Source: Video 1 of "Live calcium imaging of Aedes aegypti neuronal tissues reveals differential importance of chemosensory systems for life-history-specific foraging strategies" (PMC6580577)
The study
The authors made a mosquito strain that expresses the calcium sensor GCaMP6s under the broadly active polyubiquitin promoter, and use it to image nerve and muscle activity in adults and larvae given chemical stimuli.

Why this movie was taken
It is part of the first test of the sensor in adults with no receptor mutations (GCaMP6s/+/+). It shows the mouthparts of one living adult female, including a maxillary palp and the labium. The animal was chilled on ice, laid on its side on double-sided tape, and its antennae and proboscis were stuck down. Green is GCaMP6s, brighter when calcium rises; the grey background appears to be transmitted light. Single panel, Leica SP5 confocal, 10× magnification. The text says adults were stimulated with CO2; recordings had at least 15 s without stimulus, then about 35 s more. The time of stimulus in this file is not marked, and there is no clock or scale bar.

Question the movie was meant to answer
Does the calcium signal in the adult mouthparts change during the recording, and if so where and when?

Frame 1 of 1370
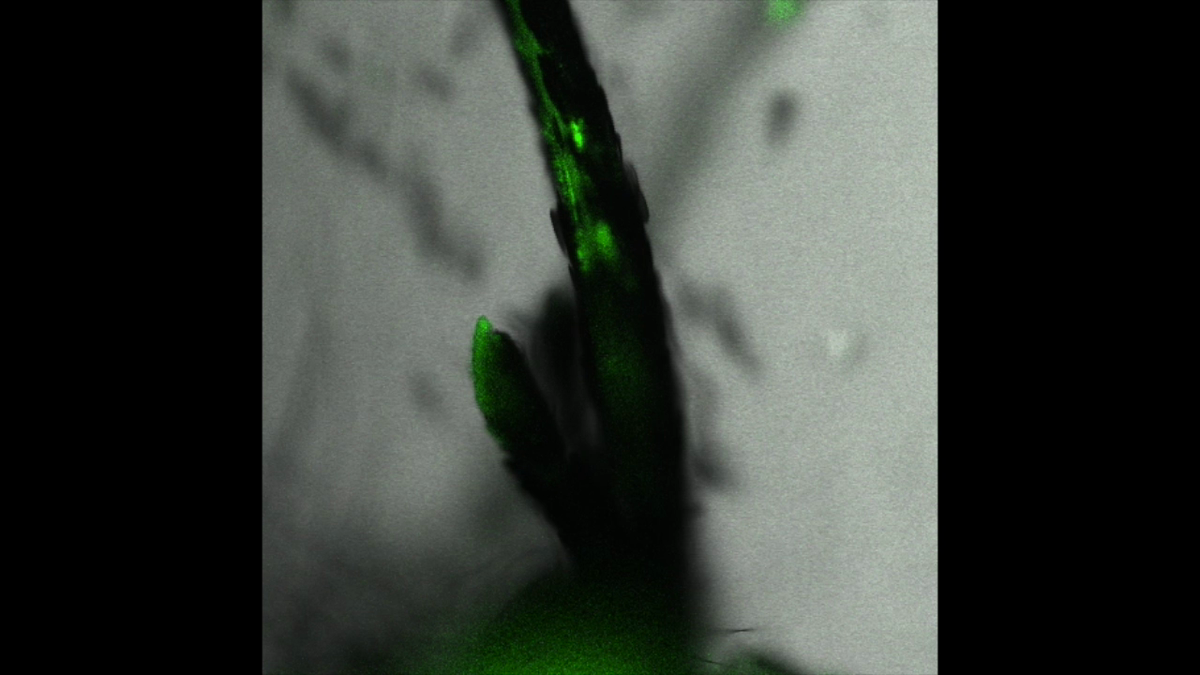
The mouthparts of a living female mosquito extend from the head, whose sensor signal is a broad, out-of-focus glow at their base. The labium is the long, scaled shaft that sheathes the piercing stylets and carries nerves, muscle and tracheae between the head and the taste-sensing tip, which lies beyond the field. The short maxillary palp beside it is a smell organ: from other work, capitate peg sensilla on its distal segment each house a neuron that detects CO2 through gustatory receptors and sends spikes to the antennal lobe, helping the female find hosts. Spiking admits calcium, which GCaMP6s reports as slower brightening. The polyubiquitin promoter is broadly active, so muscle, epidermis and other cells can contribute too, and brightness alone does not identify neurons.

At the start, the distal palp glows diffusely, strongest at its tip and along one edge, without resolvable single neurons. In the labium, a fibrous strand runs along one side, probably nerve or slender muscle, with a compact bright spot beside it and a broader patch nearer the head. These could be cells with high calcium, or simply more sensor or less shading by dark cuticle and scales. This frame sets the reference; only change over time can show activity.

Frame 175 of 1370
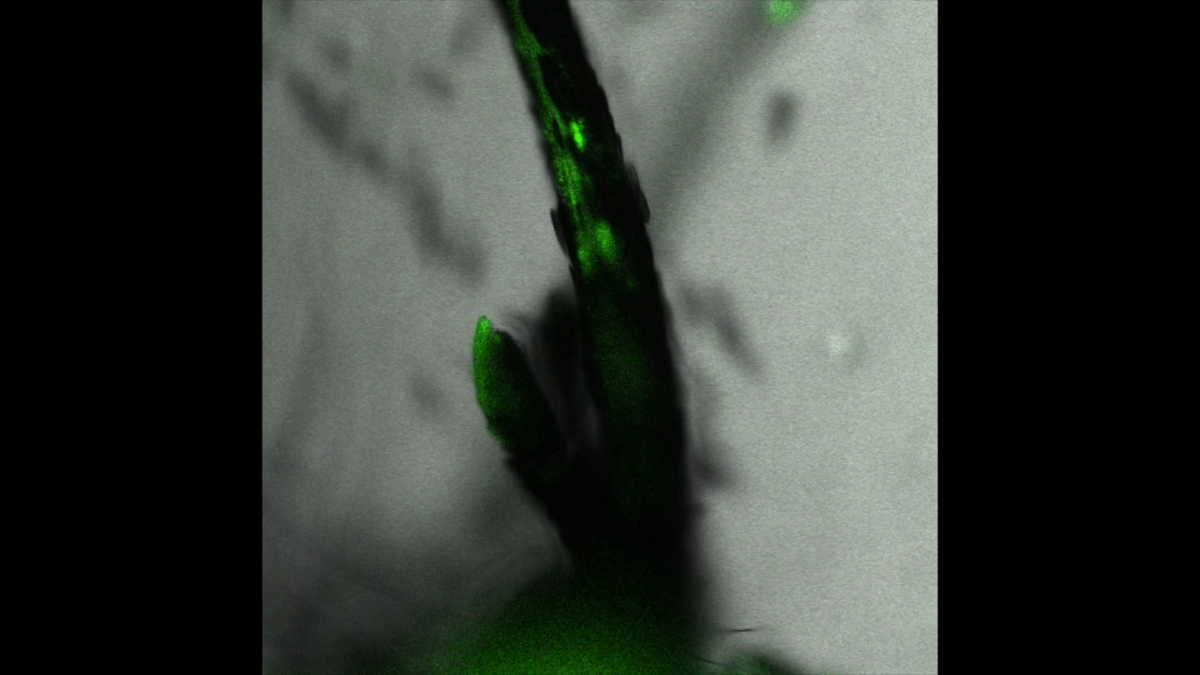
The mouthparts stay at a resting calcium level, with no sustained rise or fall in GCaMP6s signal in either the palp or the labium. The distal palp keeps its diffuse glow, strongest at the tip and along the same edge, and the labial strand, compact spot and broader patch hold their places and brightness to within frame-to-frame flicker. The labium and palp also keep their positions, so there is no sign of a large muscle contraction.

Steady signal does not mean silent neurons. From other work, CO2-sensitive palp neurons fire spontaneously, and GCaMP6s is slow enough to blend such ongoing spiking into a constant glow, further diluted here by sensor in non-neuronal cells. The stability fits an unstimulated baseline, probably the period before CO2, though the stimulus time is unmarked. It also suggests that the labium's bright spots reflect steady calcium or local sensor abundance rather than brief activity caught in the first frame.

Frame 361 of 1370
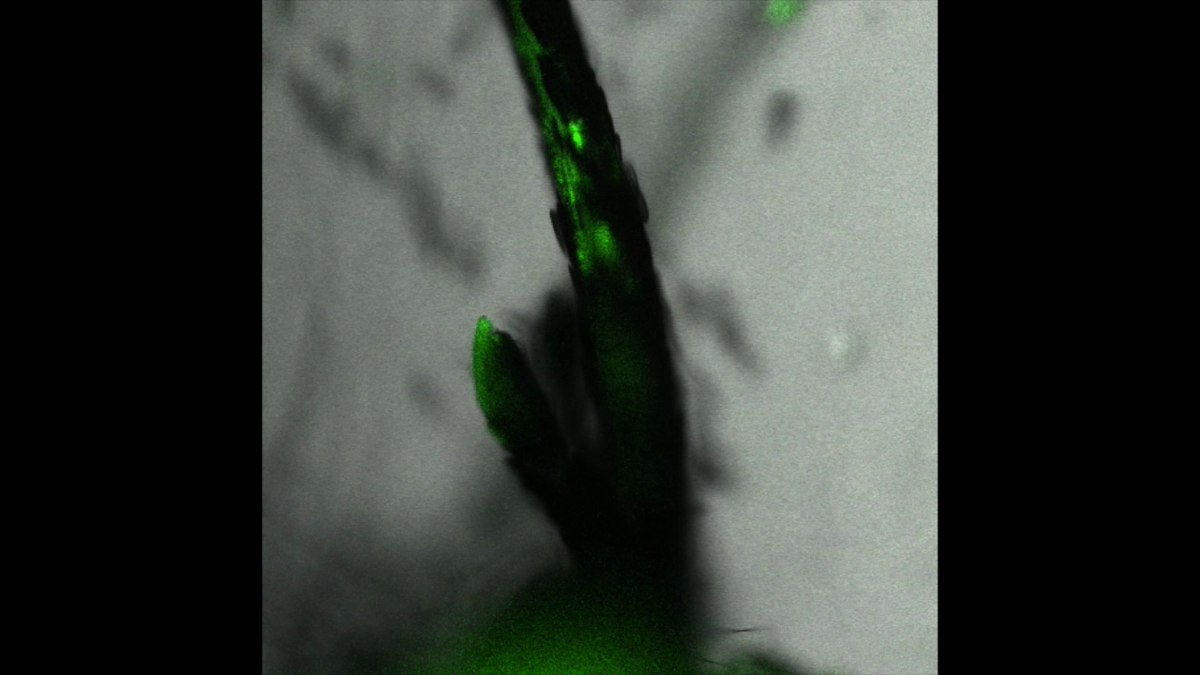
The mouthparts remain at their resting calcium level. The palp's tip-weighted glow and the labium's strand, compact spot and broader patch neither brighten nor fade beyond flicker, and no wave of signal travels along the shaft. By the end of the interval the labial strand separates a little more clearly into fine lengthwise lines, and the shaft has moved very slightly while the palp has not. This probably reflects a small change in the tissue's position or focus rather than calcium entry, which should raise the signal rather than only sharpen it. The lines fit bundled nerve or muscle fibres but do not tell the two apart.

Such prolonged steadiness makes sustained activation of the labial cells unlikely so far, though weak or brief firing in a few palp neurons could still be lost in the diffuse glow. If the file covers the roughly 50 s protocol evenly, this is still about the pre-stimulus period, so the absence of a response says nothing yet about CO2 sensitivity.

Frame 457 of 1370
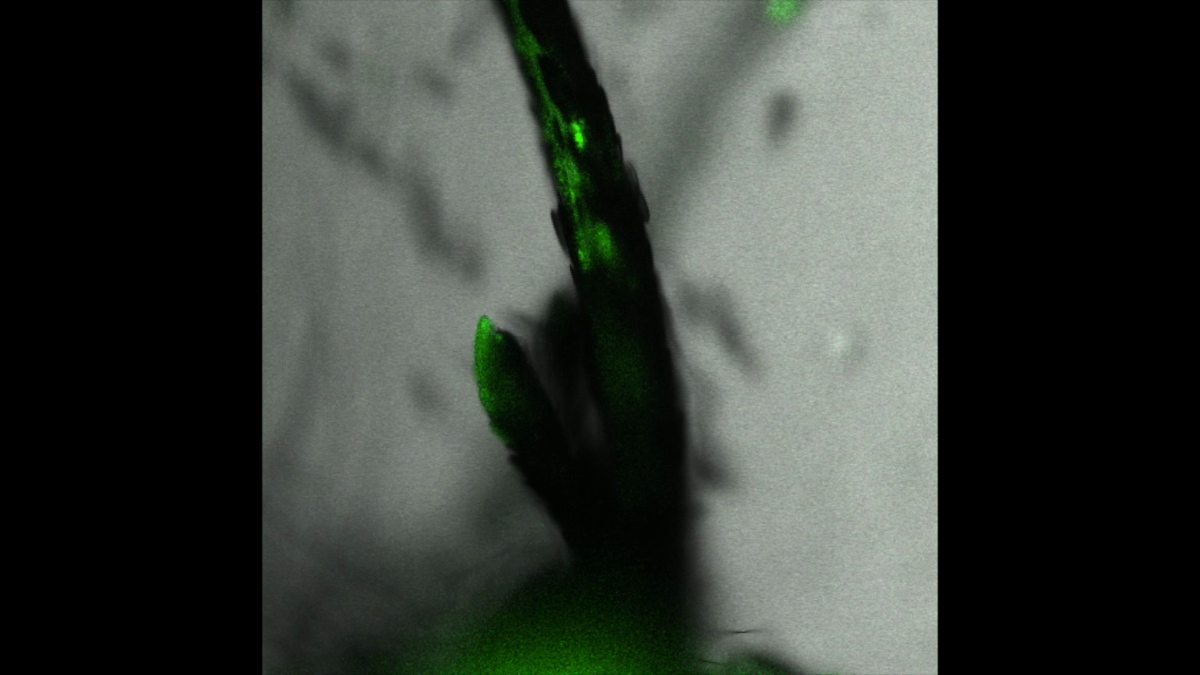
The mouthparts stay at resting calcium for most of this interval, then the animal makes a small movement right at the end. Between the last two sampled moments, the palp and labium shift slightly together, as does the blurred structure between them, probably the other palp, while much of the surrounding debris stays put. This points to a slight movement of the head or mouthparts, perhaps from muscles at their base, rather than a stage shift, though slippage on the tape is possible.

With that movement, the labial strand's fine lines blur and the patch nearer the head becomes more uneven and a little dimmer, while the palp's glowing edge looks slightly crisper. Such mixed changes fit tissue moving through the focal plane better than calcium rising in the cells. If the file spans the protocol evenly, this falls close to the earliest CO2 onset, but a spontaneous twitch is equally plausible, and no clear sensory calcium response has appeared.

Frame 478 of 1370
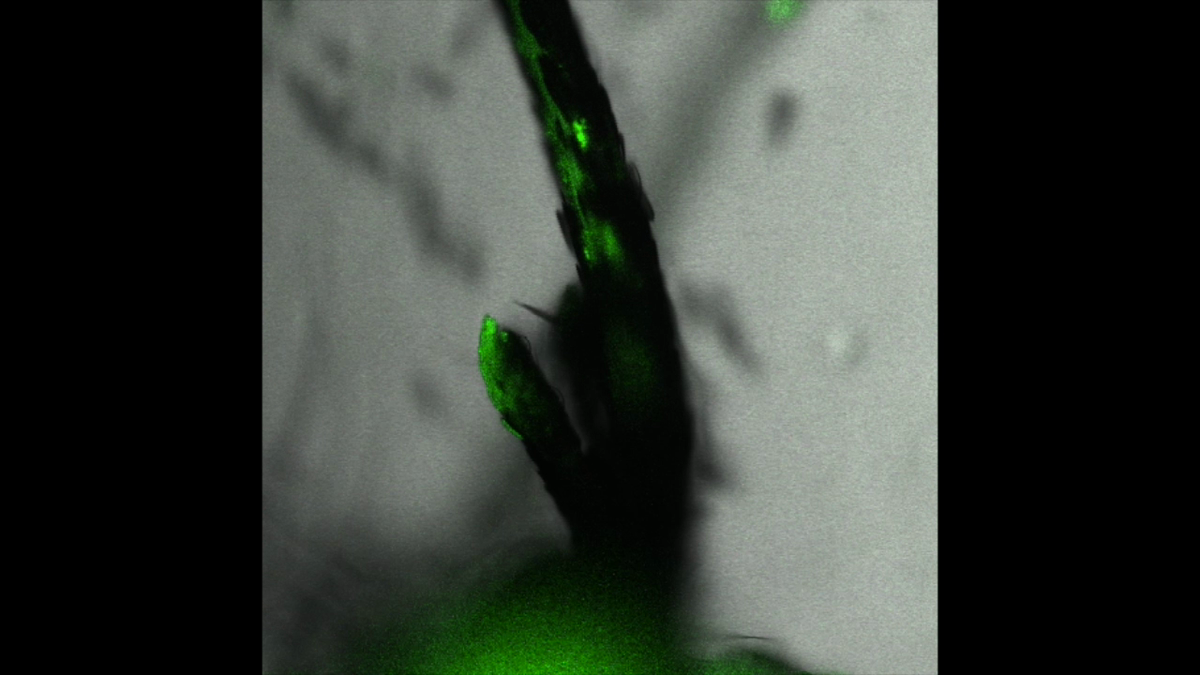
The animal's movement continues and now has a clear depth component: the head and mouthparts are probably being tilted or pulled by muscles at their base or in the neck. The palp and labium shift together while most of the surrounding debris stays put, which again argues against stage drift. Scales along the palp sharpen, as does a bristle that appears to belong to the other palp, so different tissue is entering the focal plane. The file holds each scanned image for about 23 frames, so the change is one step between neighbouring images, under a second if the file spans about 50 s.

The palp's edge and tip look brighter and more textured, lifting its total GCaMP6s signal about 40% above rest, and the head's broad glow rises more, by about 80%. The labium's compact spot and patch instead dim slightly. Because cuticle sharpens at the same time, refocusing probably explains much of the palp's gain. The head is too blurred for that test: it may have tilted toward the focal plane, or calcium may have risen in muscle or brain as the animal moved. A small calcium rise in palp neurons could also be hidden. The movement might be a reaction to CO2 or airflow, but the unmarked stimulus leaves this open.

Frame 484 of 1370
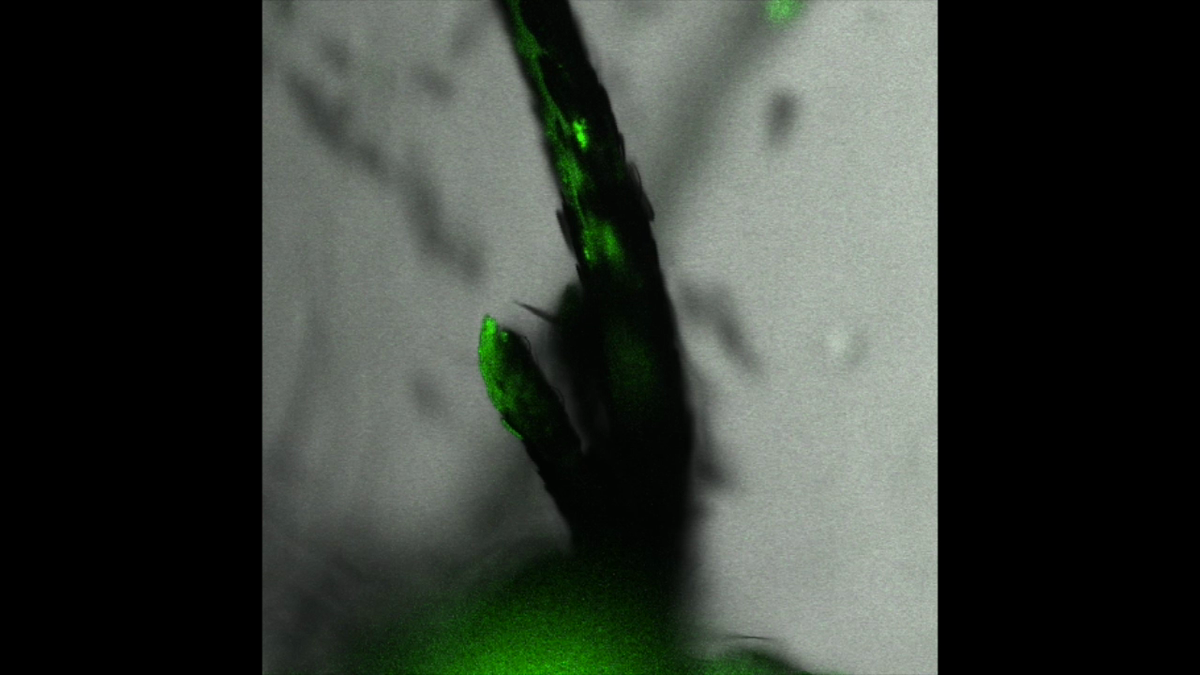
Nothing new can be learned about the mosquito here, because the file is still repeating the image that first appeared by the previous note. The palp, labium and bristle therefore look perfectly still, but this is neither a pause in the movement nor a test of whether GCaMP6s stays level. If the file spans about 50 s, a fresh image arrives only about every 0.85 s, so any faster twitch or reversal falls between images.

That sampling limits what the sensor can show. In mouse sensory neurons, GCaMP6s rises in about 0.2 s and decays with a time constant near 0.7 s after a single spike (PMC5898788), so a brief calcium event could appear in one image and be largely gone in the next. The brighter palp and head of this image may thus be refocused tissue at rest, calcium that rose during the movement, or both. Only the next images can help separate them: brightness that outlasts the sharpened scales would favour calcium.

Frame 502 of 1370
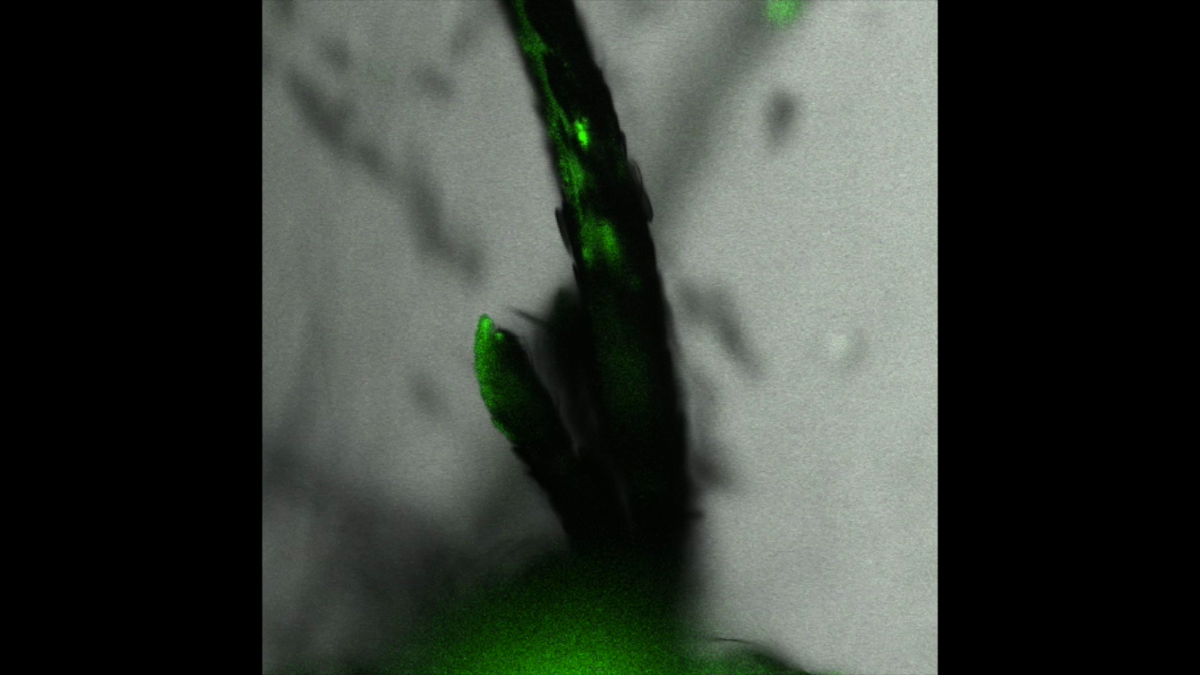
The animal keeps moving: its head end swings the base of the mouthparts toward the palp side, while the outer labium shifts by a similar small amount the other way. The shaft pivots near the compact labial spot, which moves less, as expected if neck or head muscles pull against a taped proboscis. This makes wholesale tape release less likely. A blurred dark structure beside the head also shifts, perhaps an antenna or leg, so the movement may involve more than the mouthparts.

The palp keeps its bright tip, but its surface texture smooths out and its glow weakens toward the base, while its scales and the nearby bristle blur. Its total GCaMP6s signal falls from about 40% to 13% above rest. Losing signal along with cuticle sharpness suggests that refocusing made much of the earlier brightening, although this fall, over one image interval, would also suit decaying GCaMP6s. The head's glow stays some 60% above rest, so either the head remains tilted or its calcium is still raised. The labial spot and patch do not brighten, so there is no shared calcium rise along the mouthparts.

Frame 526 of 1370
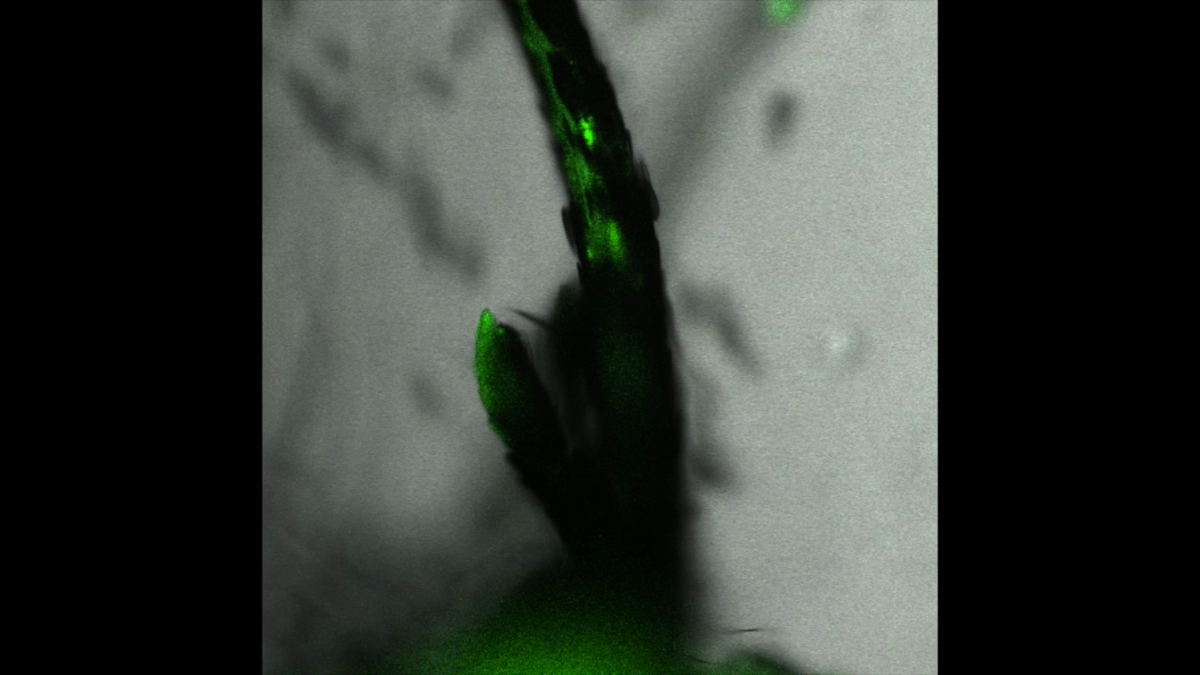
The animal moves again between two neighbouring images, probably because neck or head muscles turn the head against the taped proboscis. The labium bows: its outer part slides away from the palp while its base barely moves. The palp tip nudges forward, toward the proboscis tip. The large blurred structure beside the head, perhaps a leg or antenna, swings out of its earlier place, which strengthens the case for a movement involving more than the mouthparts. With one image roughly every 0.85 s, if the file spans about 50 s, separate muscle bursts cannot be told from one continuous pull.

The labium's compact spot now resolves into smaller pieces, and the patch nearer the head narrows into a brighter streak, as the bristle sharpens. Refocusing therefore explains this better than calcium entry. The palp keeps its tip-weighted GCaMP6s signal, now only about 8% above rest. The head's glow drops back most of the way to its resting level and draws away from the mouthparts. Displacement is the simplest reason, but a short calcium rise that has decayed would look the same.

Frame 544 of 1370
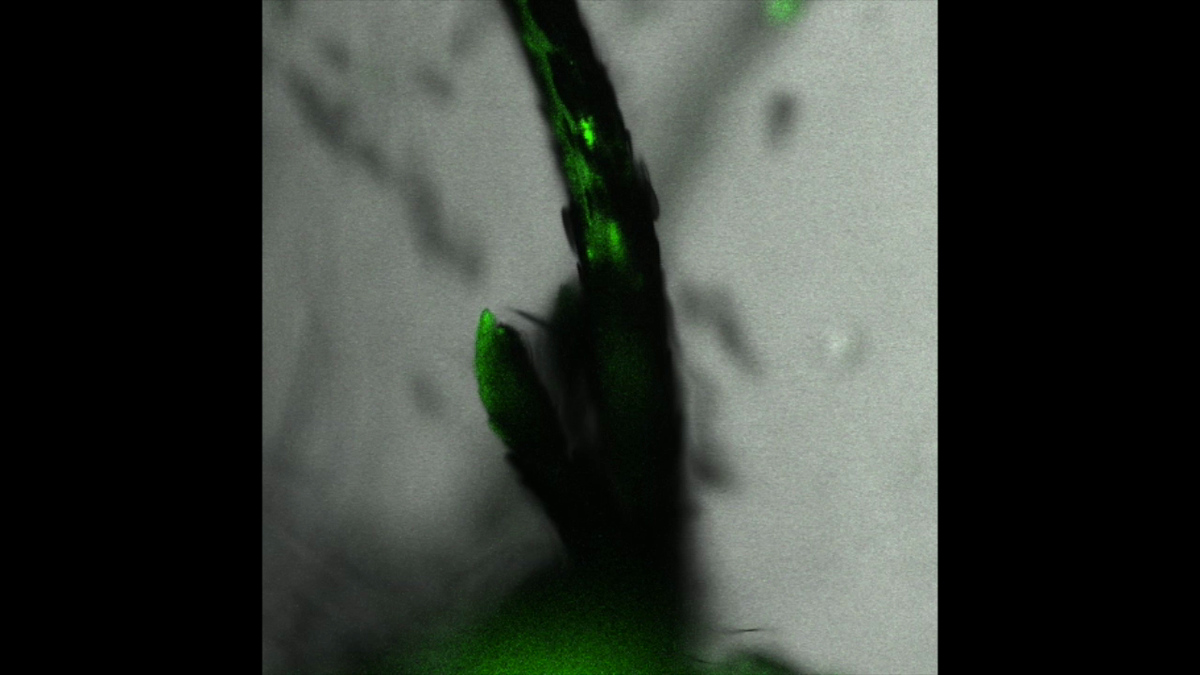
The mouthparts' new bowed posture is still seen through the same captured image, so this interval cannot show whether the animal holds it with steady muscle tension, rests against the tape, or keeps moving. Unchanged GCaMP6s in the palp and labium is likewise not a physiological result here.

What the image does offer is anatomy. The labium's compact spot remains resolved into small pieces, and a fine branch seems to connect it to the lengthwise strand. That could be a nerve branch reaching a cell cluster, but slender muscle or another sensor-expressing cell remains possible. The palp tip stays the brightest part of the palp, at close to its level before the movement began. The head's glow is only slightly above rest. In this one moment, then, the earlier brightening of the palp and head has mostly gone even though the labium is still bowed.

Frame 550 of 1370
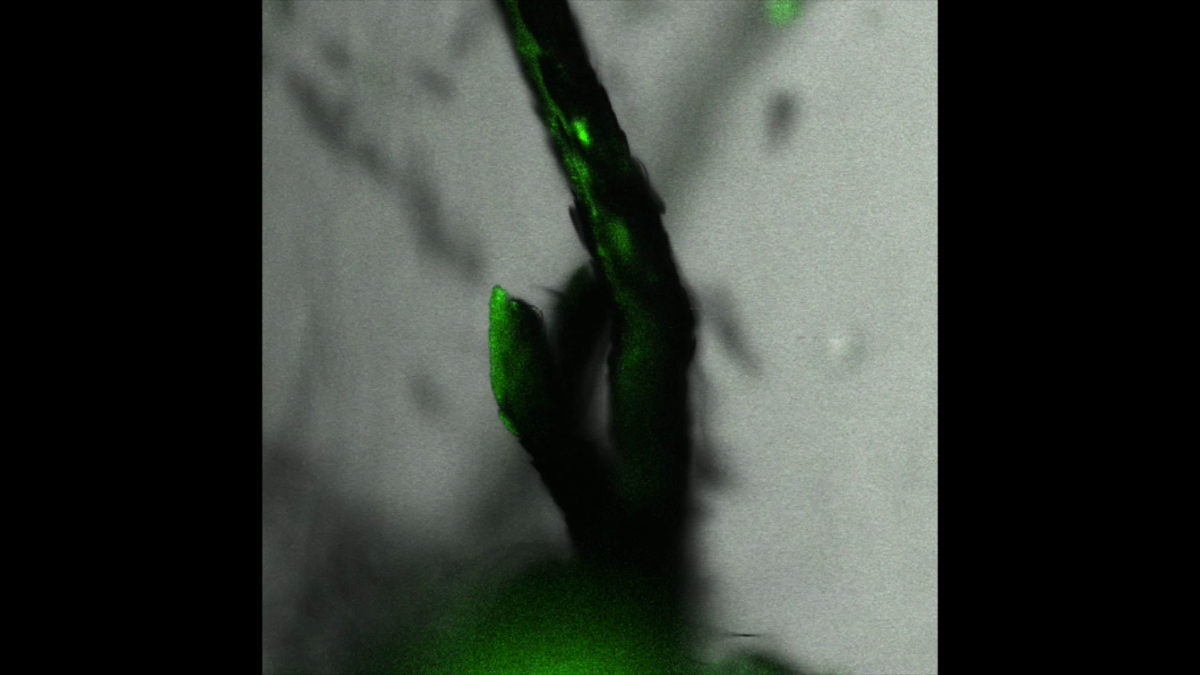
The mosquito pushes its head forward and the labium buckles. The head's glow and the palp advance toward the proboscis tip, while the labium's compact spot shifts far less, slightly back toward the palp side. Between them the shaft bends into a clear elbow away from the palp, opening a gap that exposes more of the probable second palp. This fits neck or body muscles driving the head against a proboscis still taped farther out, so the bend is probably passive. The head's earlier withdrawal and this advance suggest back-and-forth struggling, and make simple tape release less likely. The push happened between two neighbouring images, within about 0.9 s if the file spans about 50 s; because each image is scanned line by line, a fast movement could exaggerate the bend.

The palp's outer edge brightens, bringing its total GCaMP6s signal back to about 40% above rest, but its outline and tip scales sharpen too. The head's glow also rises somewhat. In the labium, the spot and the patch nearer the head dim while a faint glow becomes visible around the elbow. These mixed changes favour tissue shifting in depth over a shared calcium rise, although GCaMP6s could still be reporting a palp response beneath the movement.

